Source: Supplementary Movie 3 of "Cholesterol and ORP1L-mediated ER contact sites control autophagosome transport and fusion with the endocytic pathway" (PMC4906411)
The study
The authors change cholesterol levels in cultured human cells and follow autophagic vacuoles (autophagosomes and the later compartments they become after meeting late endosomes or lysosomes), asking what governs where they sit and how they move.

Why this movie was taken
It is one of three live-cell movies of MelJuSo (human melanoma) cells: normal medium, cholesterol-limiting medium, and, here, exposure to U18666A, an inhibitor of the endosomal cholesterol exporter NPC1, used to accumulate cholesterol in late endosomes. Cells were transfected with mCherry-LC3 (red), which marks autophagic vacuoles and can also be diffuse in the cell; cells without it were not visibly transfected. Lysotracker green (green) labels acidic late endosomes and lysosomes; yellow is overlap of the two. Single panel, confocal, 63x objective. The caption gives one image every 10 s for 8 min (the methods say about 5 frames per minute); the file has 46 frames. No clock or scale bar is printed in the frames.

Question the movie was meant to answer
With cholesterol accumulated in late endosomes, where are the LC3 vesicles, how do they move, and do they carry Lysotracker?

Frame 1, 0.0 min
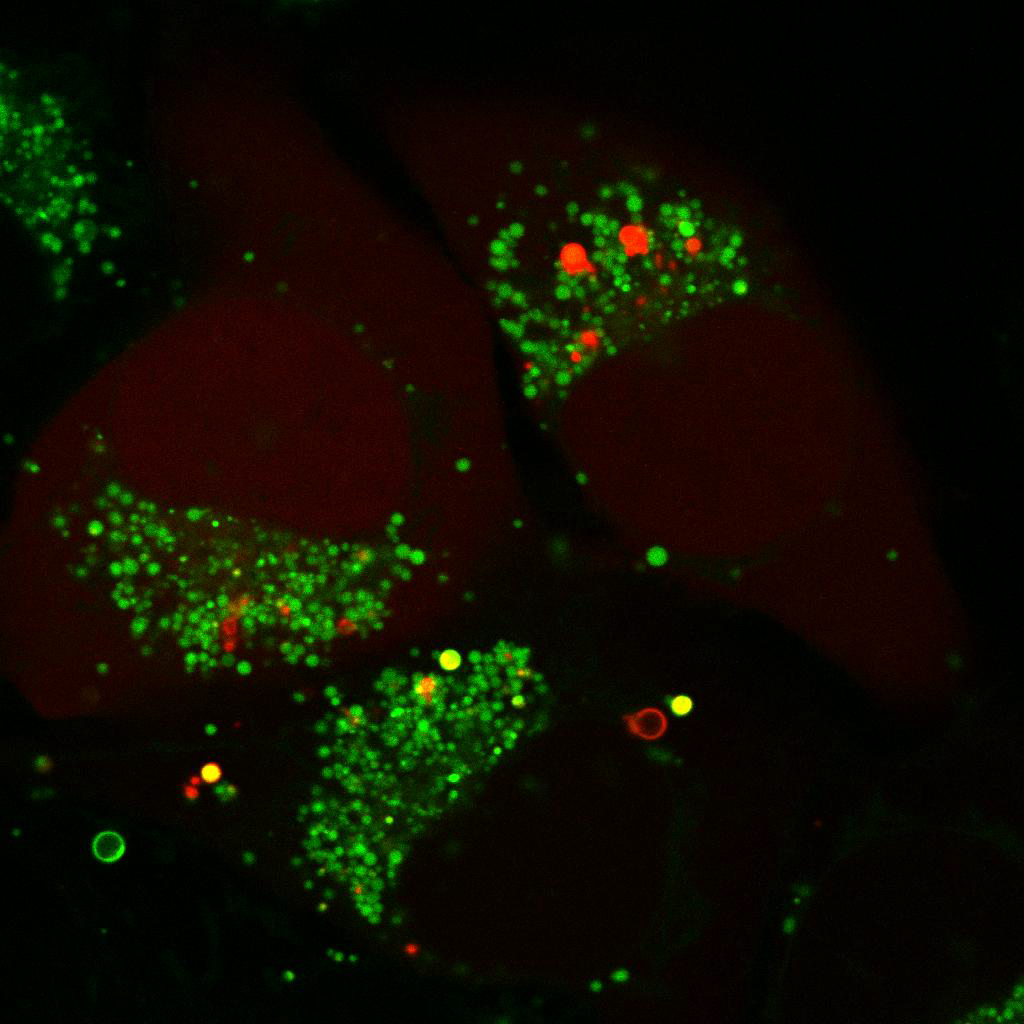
In these melanoma cells, autophagosomes carry lipidated LC3, ride microtubules, and fuse with late endosomes or lysosomes, which supply acid and hydrolases. Dynein pulls these organelles toward the cell centre and kinesins push them outward. NPC1 normally exports LDL-derived cholesterol from late endosomes. U18666A blocks it, and earlier work on late endosomes indicates that high cholesterol lets the sensor ORP1L keep Rab7–RILP–dynein engaged, favouring minus-end transport. The movie asks whether LC3 vesicles follow that rule, and whether they acquire acidic content.

The acidic compartments are already gathered: each well-seen cell packs its Lysotracker vesicles into a dense cap on one side of the nucleus, probably around the microtubule-organizing centre, leaving few in the periphery. They still hold Lysotracker, so they remain acidic. Most LC3 structures sit within these caps. In the upper right cell the large ones lack Lysotracker, so they are probably unfused or not acidified, though aggregates of overexpressed LC3 are possible. The lowest transfected cell, with little diffuse LC3, has several double-positive vesicles, consistent with autophagosomes that have met acidic compartments, plus an LC3 ring with a small LC3-positive knob and no acidic lumen. A few of its LC3 vesicles lie outside the cap, so clustering is incomplete. Motion cannot be judged yet.

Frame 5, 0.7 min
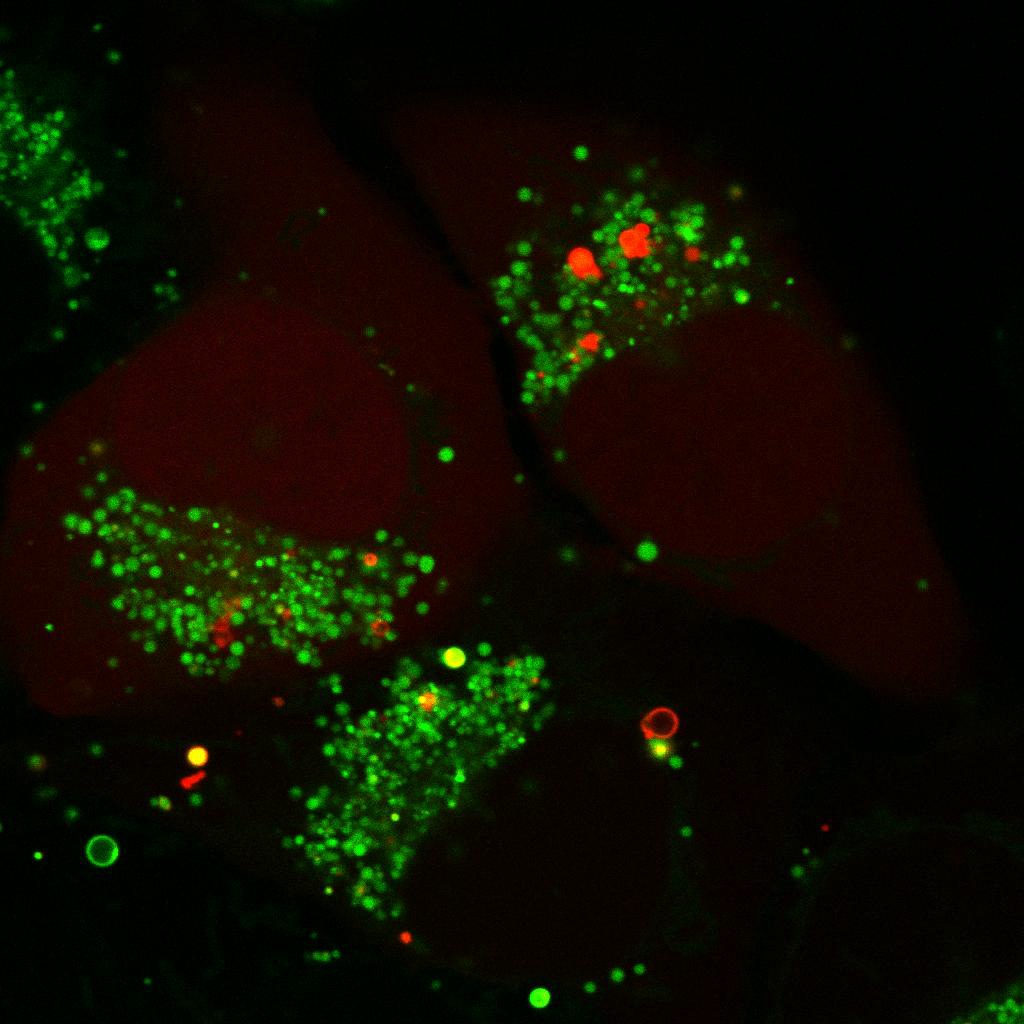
The clustered organelles remain mobile but make little net progress: over 40 s the caps hold their place beside the nuclei while vesicles jostle and exchange neighbours inside them. This suggests that retention is dynamic, probably dynein-biased transport plus crowding, rather than a frozen pool. The large LC3 bodies in the upper right cell barely move and still lack Lysotracker.

Outside the cap of the lowest transfected cell, an acidic LC3 vesicle leaves the side of the LC3 ring, slides along the nuclear flank, then apparently swings back beneath the ring within about 10 s. Such a reversal would fit dynein and kinesin alternating on one cargo, although its dimming shows it also changed depth. The ring's lumen stays free of Lysotracker, so contact has not yet produced visible acidification or proven fusion. Farther out, separate LC3 puncta beside another double-positive vesicle now form a short rod, either a tubule turning into plane or puncta joining.

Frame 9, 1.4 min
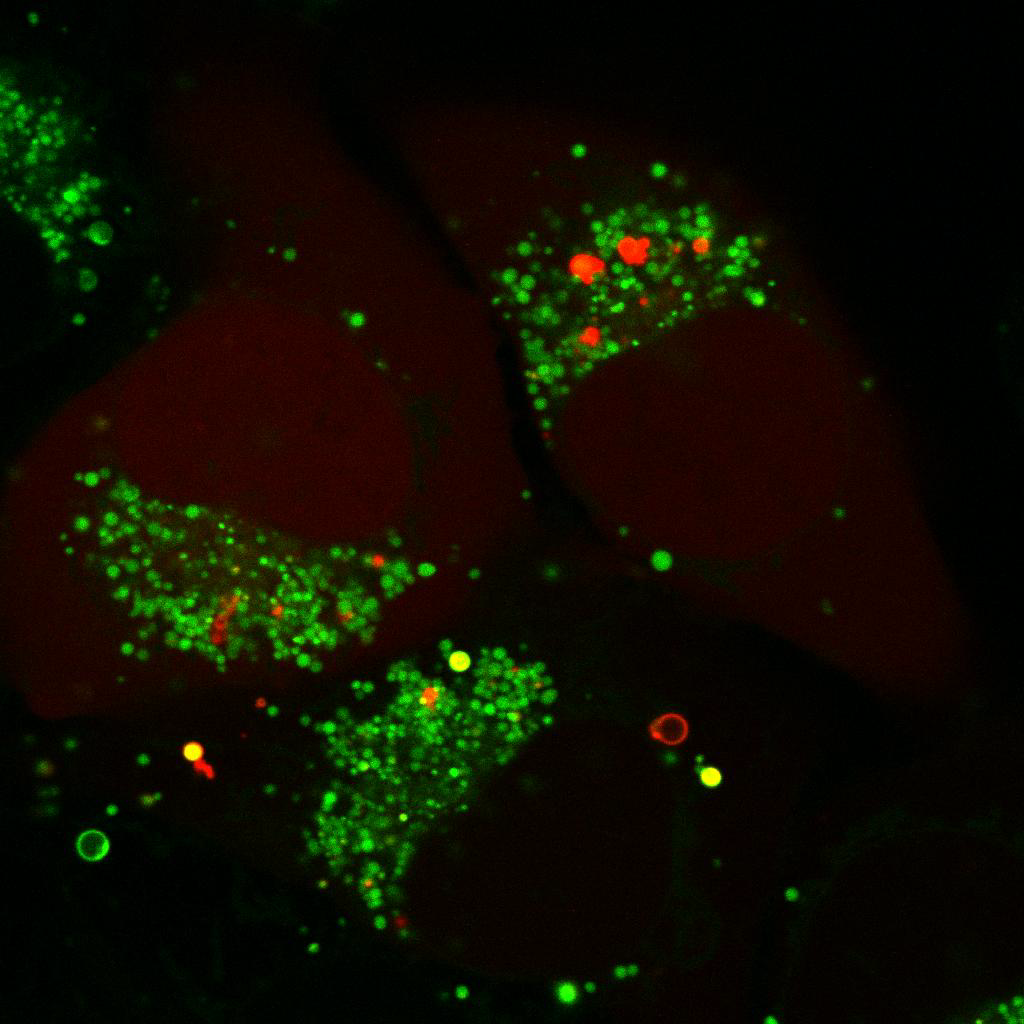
LC3 vesicles outside the caps travel both ways, while one LC3 body inside a cap begins to take up Lysotracker. On the outer side of the lowest cell's cap, a small double-positive vesicle jumps toward the cap by about a third of a nuclear width in 10 s, pauses, then runs back out by 1.2–1.4 min, so dynein and kinesin probably both act on it. Across the nucleus, the acidic LC3 vesicle parts from the LC3 ring without visible fusion and makes slow net progress away, changing direction, more like short runs with pauses. The ring keeps its size and its lumen stays free of Lysotracker, so proximity was not enough for lasting, visible acidification.

Near the outer edge of the upper right cell's cap, a round LC3 body that lacked Lysotracker touches a bright acidic vesicle, and Lysotracker within its outline roughly doubles between 0.9 and 1.4 min. Content delivery is possible, but overlap with that neighbour could also raise the signal. The two largest LC3 bodies there show no comparable lasting gain.

The LC3 rod comes to touch its double-positive neighbour by 1.2 min and is still attached at 1.4 min. This may be tethering or docking, but the rod remains Lysotracker-negative and fusion is unproven. The caps hold their places.

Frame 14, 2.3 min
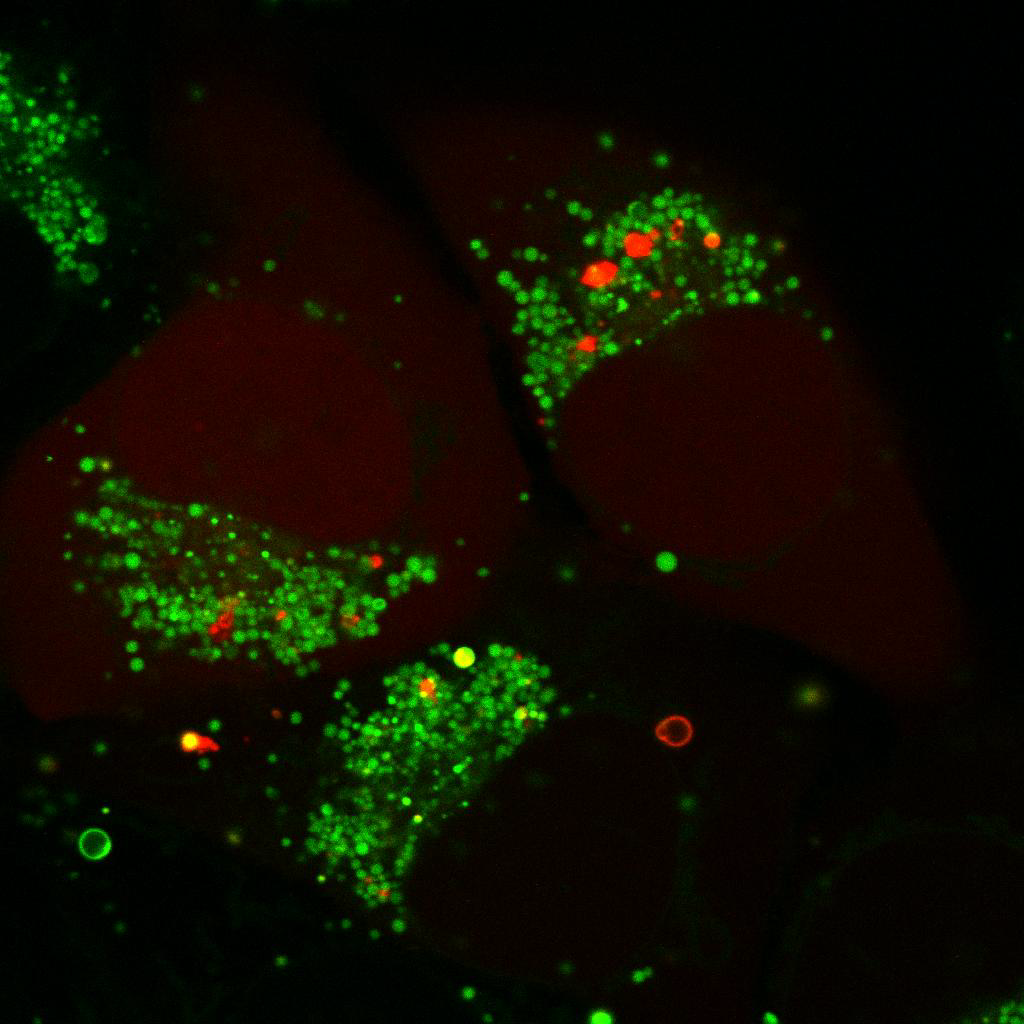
Cholesterol loading has not imposed one direction: in the lowest cell one acidic LC3 vesicle runs outward while two other LC3 vesicles move inward. The acidic vesicle that left the LC3 ring travels away from the nucleus and the cap, moves fastest around 1.8–2.0 min, then nearly stops, dim and blurred because it has left the focal plane. Kinesin probably won on that cargo, although microtubule orientation is unseen. On the cap's other side, the small double-positive vesicle turns from the periphery and speeds toward the cap's lower end from 2.0 min, as a dynein run would look. Along the nucleus, an LC3 vesicle without visible Lysotracker creeps to the same end of the cap and by 2.3 min has probably slipped in among the acidic vesicles.

In the upper right cell, the round LC3 body now carries Lysotracker across its whole outline, at about twice its early level, even where its surroundings are dim. This favours content delivery from the acidic vesicle it touched, although the fusion itself is not resolved. The largest LC3 bodies there stay unacidified.

The LC3 rod stays attached to its double-positive neighbour and swings from pointing toward the cap's lower end to pointing sideways toward the cap, as if physically linked by a tether or as a tubule, without visible mixing. The ring's lumen stays negative.

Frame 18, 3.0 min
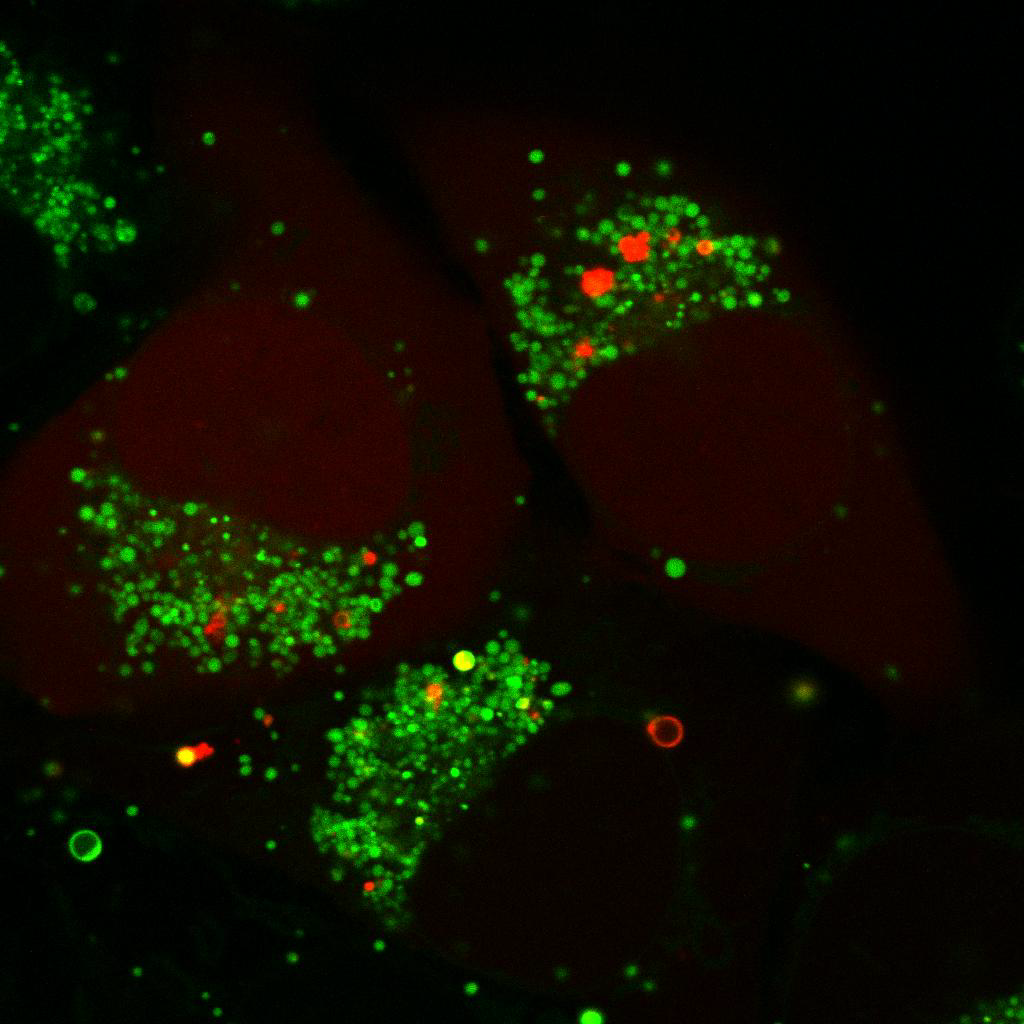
The lowest cell's cap takes in the inbound double-positive vesicle, while other LC3 vesicles stay outside beside acidic partners. The vesicle reaches the cap's lower edge at 2.5 min, after covering about half a nuclear width in 30 s, and is then lost among the cap's vesicles; dynein delivery followed by capture would fit. The LC3 vesicle that entered the same end earlier stays there.

Between the two lower caps, a dim LC3 punctum gains a Lysotracker vesicle at its side by 2.7 min. The pair still touches at 3.0 min, the partner shifting around it, and the punctum remains mostly LC3. This fits tethering before fusion, but a chance neighbour is possible. A small acidic vesicle also appears against the LC3 ring at 2.5 min and is gone by 2.7 min, leaving the lumen negative.

The LC3 rod and its double-positive neighbour shift slightly together while the rod tilts the other way, which strengthens the case for a physical link. At the edge of the left transfected cell's cap, Lysotracker vesicles briefly line up in single file at 2.5 min, then separate without going far; they may share a microtubule. In the upper right cell, the round LC3 body keeps its Lysotracker, so that change is not a passing flicker, while the largest LC3 bodies remain Lysotracker-negative.

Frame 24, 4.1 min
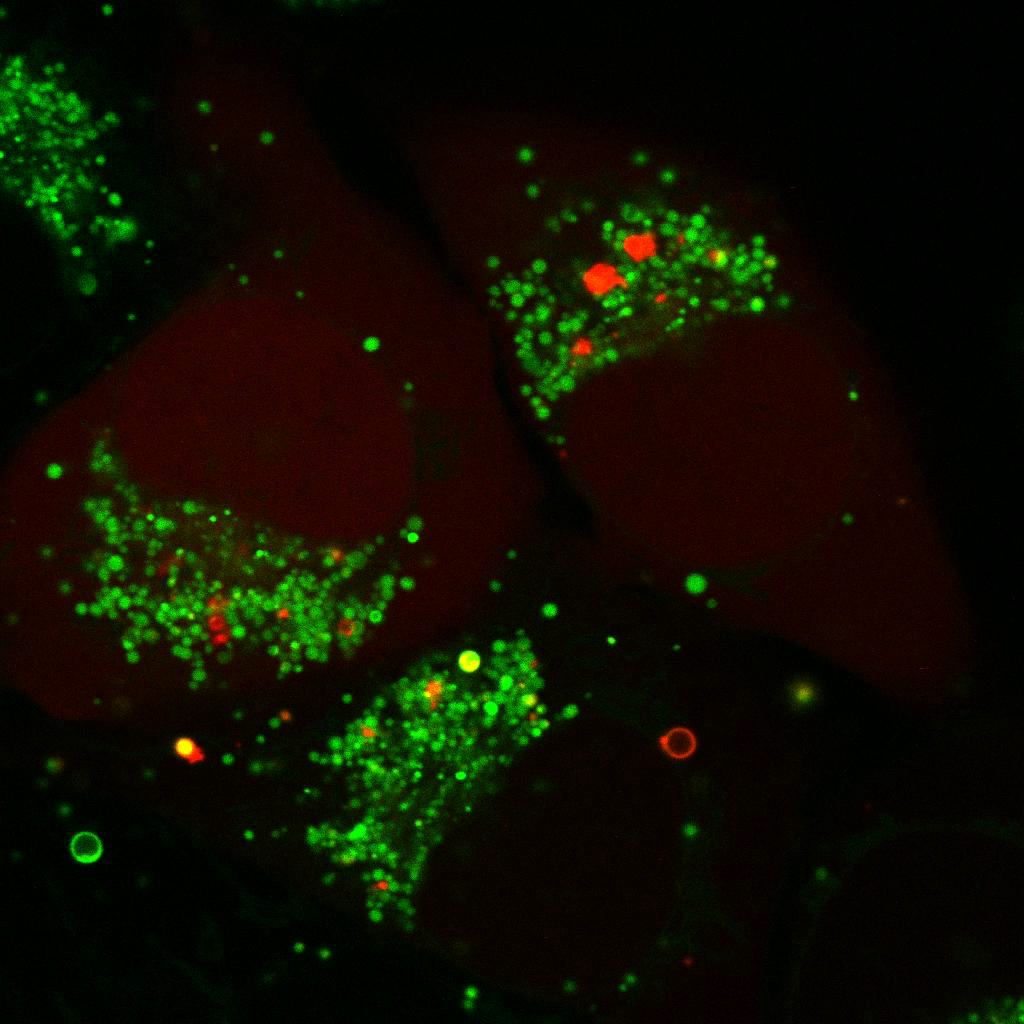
The caps keep capturing LC3 vesicles. At the nuclear-facing edge of the left cell's cap, an LC3 punctum moves inward during the first 30 s or so, then parks among Lysotracker vesicles. This fits a short dynein run ending in capture, although microtubule polarity is unseen. Its LC3 signal then dims and overlaps Lysotracker; acidification after fusion is possible, but so are a focus change and overlap with neighbours.

In the lowest cell, Lysotracker vesicles line up in files along the cap's nuclear side from about 3.4 min and remain aligned at 4.1 min. They probably share microtubules, so the cap has internal tracks, yet the files do not empty it.

Outside the cap, the LC3 rod pivots on its double-positive neighbour, still attached and largely Lysotracker-negative. The LC3 punctum between the lower caps drifts slowly inward, and its Lysotracker signal creeps up while its LC3 stays about as bright. That hints at slow acidification, but acidic vesicles touching it could contribute. The LC3 ring shifts slightly, its lumen negative, and the upper right cell's largest LC3 bodies also remain unacidified.

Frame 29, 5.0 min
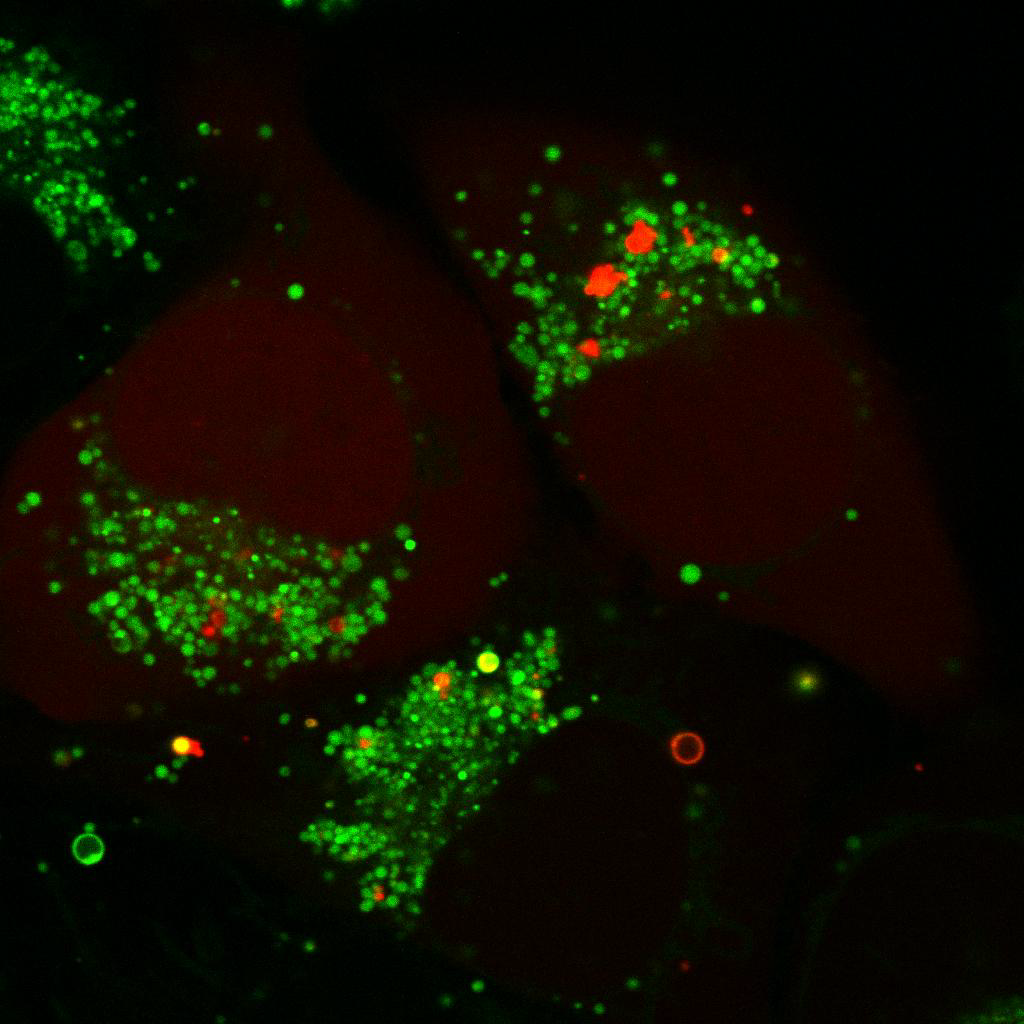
LC3 vesicles outside the caps now show two outcomes side by side, inward movement and staying out, and one of them is gaining Lysotracker. Between the two lower caps, the LC3 punctum makes a quick step toward the lowest cell's cap around 4.3–4.4 min, then parks just short of it. Its Lysotracker signal roughly doubles over this interval while its LC3 hardly changes, and by 5.0 min it stands apart from other acidic vesicles. A focus change should alter both signals, so gradual acidification after fusion is now the better reading, although a close unresolved partner is not excluded. In the upper right cell, an LC3 punctum appears just beyond the cap's outer edge around 4.3 min and stays there, Lysotracker-negative, so cholesterol loading has not pulled every LC3 vesicle inward. The round LC3 body in that cap is obscured by a bright acidic neighbour, then re-emerges at 5.0 min still carrying Lysotracker.

The punctum parked in the left cell's cap loses its Lysotracker overlap by 4.3 min, so my earlier hint of acidification was probably just a passing neighbour.

The LC3 rod flips to the opposite tilt at 4.8 min and back by 5.0 min, still attached. The upper right cap loosens on its left flank without dispersing, and the LC3 ring's lumen remains negative.

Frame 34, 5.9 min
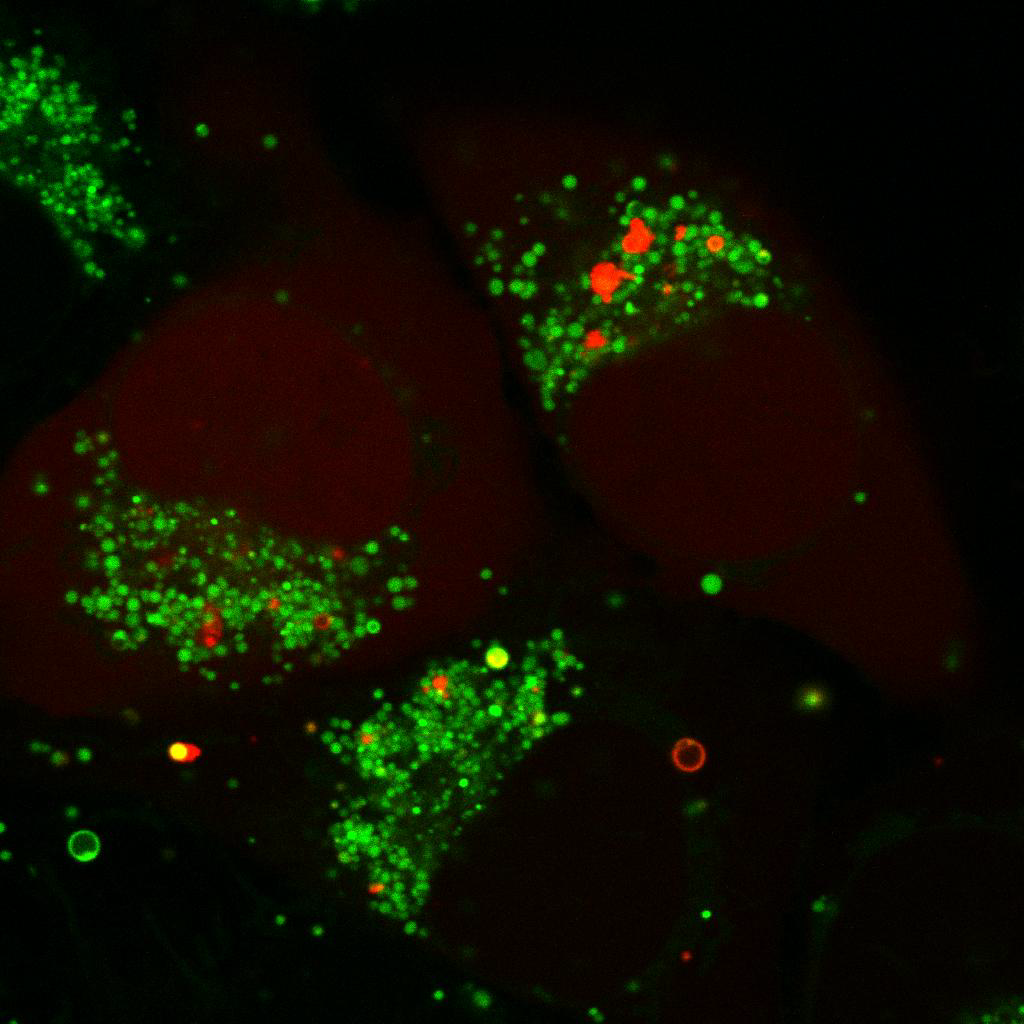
The lowest cell's cap draws in a stray lobe while its LC3 vesicles outside mostly hold their places. The cap's lower outer lobe of Lysotracker vesicles pulls back toward the main mass, mostly by 5.5 min, without losing its clustering. Dynein-biased retrieval could do this, as could shared tethers or cytoplasmic flow.

In the left cell's cap, an LC3 body seen as a small ring several times before is in focus again from 5.2 min, with a dim, Lysotracker-poor lumen and an acidic vesicle close beside it from 5.5 min. Being packed among acidic compartments has therefore not visibly acidified it.

The LC3 rod stops swinging and shortens into a blunt body against its double-positive neighbour. That could be a tubule retracting or tilting out of plane; it stays largely Lysotracker-negative. The punctum between the lower caps has stalled and keeps its mixed signal. The acidic LC3 vesicle that ran outward earlier is still parked beyond the LC3 ring. Past a narrow gap, in a faintly expressing neighbour, an LC3 punctum drifts slightly. In the upper right cell, the punctum beyond the cap disappears at 5.9 min, probably leaving focus.

